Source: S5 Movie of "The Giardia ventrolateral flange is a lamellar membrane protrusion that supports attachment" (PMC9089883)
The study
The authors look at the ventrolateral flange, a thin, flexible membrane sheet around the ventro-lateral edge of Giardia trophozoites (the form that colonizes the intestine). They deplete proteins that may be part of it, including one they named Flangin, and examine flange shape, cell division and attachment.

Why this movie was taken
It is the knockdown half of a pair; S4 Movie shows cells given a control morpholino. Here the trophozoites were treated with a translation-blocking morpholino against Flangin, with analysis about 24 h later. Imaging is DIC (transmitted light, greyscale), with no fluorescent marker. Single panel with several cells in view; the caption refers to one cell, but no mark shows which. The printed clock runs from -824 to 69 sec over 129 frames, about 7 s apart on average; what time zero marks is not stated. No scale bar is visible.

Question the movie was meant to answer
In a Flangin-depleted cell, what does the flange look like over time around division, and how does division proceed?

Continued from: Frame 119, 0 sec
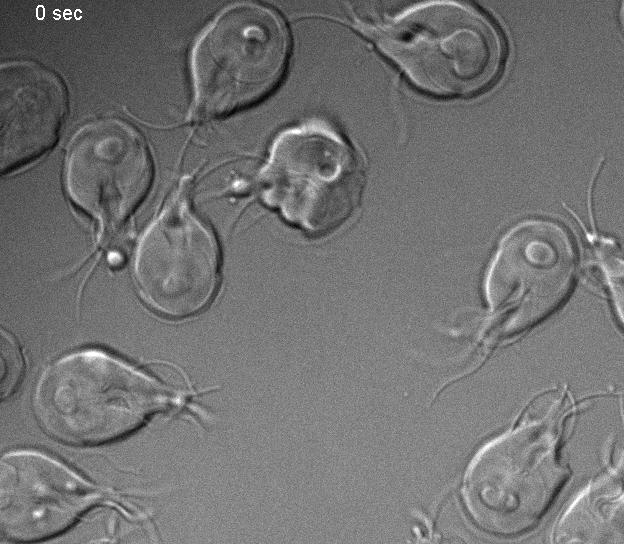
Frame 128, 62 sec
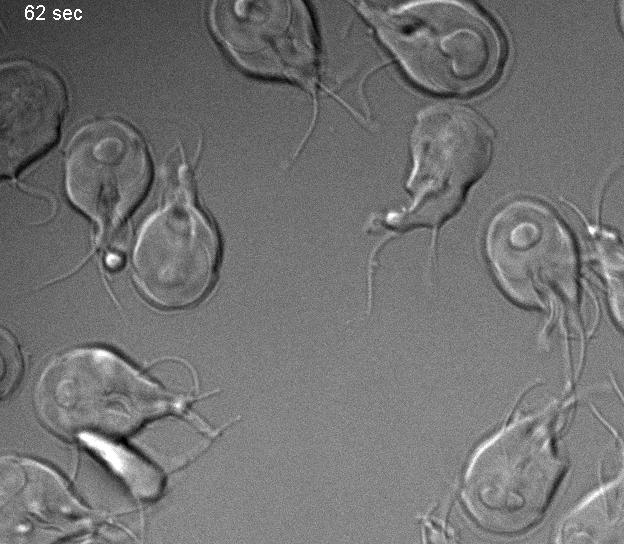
The two-spot cell divides, and its daughters come apart within about a minute even with Flangin depleted. The ridge seen at 0 sec deepens into a cleft, and by 20 sec two lobes diverge from a shared tail. By 27 sec they are splayed wide and joined only posteriorly, as in the control-morpholino cell at this clock time and as expected when *Giardia* cleaves from anterior to posterior. At 34 and 41 sec one daughter overlaps the bare-area cell while the other hangs from the same tail region on edge, so the linked pair is probably swimming.

At 48 sec the daughters' tails are more than a body length apart, yet a faint beaded thread still runs between them: probably the drawn-out bridge, perhaps with flagella alongside. It has broken by 55 sec, when the daughter on edge near the lower-left cells trails a filament about 1.2 body lengths long, longer than the flagella around it. Flagellar pulling probably stretched and broke the bridge; the control daughters part through a similar thread.

The flat daughter has a crumpled outline and a flared anterior sheet with corners. A companion movie with no stated knockdown shows the same flared sheet at 48 sec, so newborn shape accounts for it as well as Flangin loss does.

The earlier squatness and lobing now read as division remodelling; zero probably marks cleavage onset.

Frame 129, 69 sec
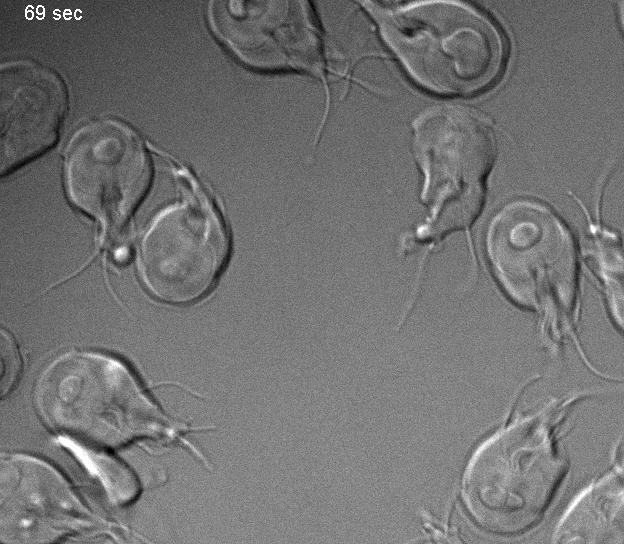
The two daughters are now separate, and each is starting to manage its own contact with the surface. The flat daughter swings its tail toward the bare-area cell while its anterior stays beside the neighbour with the heart-shaped bare area. Flagellar thrust is probably pivoting it about a front end that already resists sliding, though 7 s is too short to prove disc attachment. Its body stays waisted and crumpled, and its anterior margin flares into a thin, stepped sheet with projecting corners. A newborn in the companion movie of normal flange regrowth has the same flared corners within its first minute and rounds up over several minutes, so this shape cannot be blamed on Flangin loss; a lasting defect would need later frames.

The other daughter remains on edge between the lower-left cells. It shifts slightly and shows more of one face beside its sharp edge, so it may be rolling toward the surface, but it has not attached flat. Its long filament was already shorter at 62 sec and is now barely visible, which fits a snapped bridge being drawn in, although a flagellum that swung out of focus would look alike.

Flangin depletion therefore did not block cytokinesis here; how well the daughters attach is unresolved.

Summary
*Giardia* trophozoites hold a surface with the ventral disc while flagella push and turn them. Division must remodel the disc and then split the cell without myosin. Most Flangin-morpholino cells stayed flat and teardrop-shaped, pivoting or gliding on slipping discs. One swimmer arrived by -461 sec, held one spot from about -335 to -258 sec, then let go. The cell with two bright tail spots divided. Its lobed central structure became a ridge and pit by -258 sec, and its tail bulge grew. It was squat by -167 sec and made nearly four turns, all in one direction, between -251 and -41 sec. The spin then stopped, a ridge rose across the body by -34 sec, and cleavage probably began near 0 sec. Two lobes parted from a shared tail by 20 sec, a thin thread still joined the daughters at 48 sec, and it had broken by 55 sec. At 69 sec one daughter lay flat and crumpled; the other was still on edge.

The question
Partly. A thin rim bordered the two-spot cell's anterior before division (-824, -454 and -237 sec), so its flange was probably not wholly lost. The rim looked stepped at -62 sec and wavy at 0 sec, and was last clear at 13 sec. The control-morpholino cell's rim also lasted until just after 0 sec, but its body stayed smoother and showed two rounded disc outlines. The flat daughter's flared anterior with corners matches a newborn in the companion movie of normal flange regrowth, so it is not evidence of a flange defect. Cytokinesis followed the control's course and timing: lobes joined at the tail at about 27 sec, then a thin thread, then separation within about a minute. This is one division, without a flange marker or measure of remaining Flangin, and it ends before the daughters' flanges regrow or their attachment can be judged.

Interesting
1. The two-spot cell spun in one direction before cleaving, whereas the control cell only swung back and forth within about 130 degrees. Disc remodelling with a weak flange may loosen grip while the flagella keep beating. I am sure of the spin, but with one cell each the cause is a guess. Filming many control and knockdown divisions with a tagged disc protein would show whether spinning tracks disc breakdown.

2. Its one-sided tail bulge was visible early and grew by -314 sec, long before cleavage; the dividing control cell has no such bulge. It could be membrane gathered for the daughters, a new flagellar exit site or an unrelated deformity. Confidence in the bulge is high, in any role low. Membrane dye and tagged axonemes would separate these, and many divisions would show whether it is regular.

3. The daughters differed at 69 sec: one lay flat with a bright tail spot, the other on edge. They may inherit unequal surface contact or differently aged flagella, or chance may decide. The pose difference is clear, but inheritance is speculative. Longer tracking with disc and flagellar-age markers, in controls too, would test it.

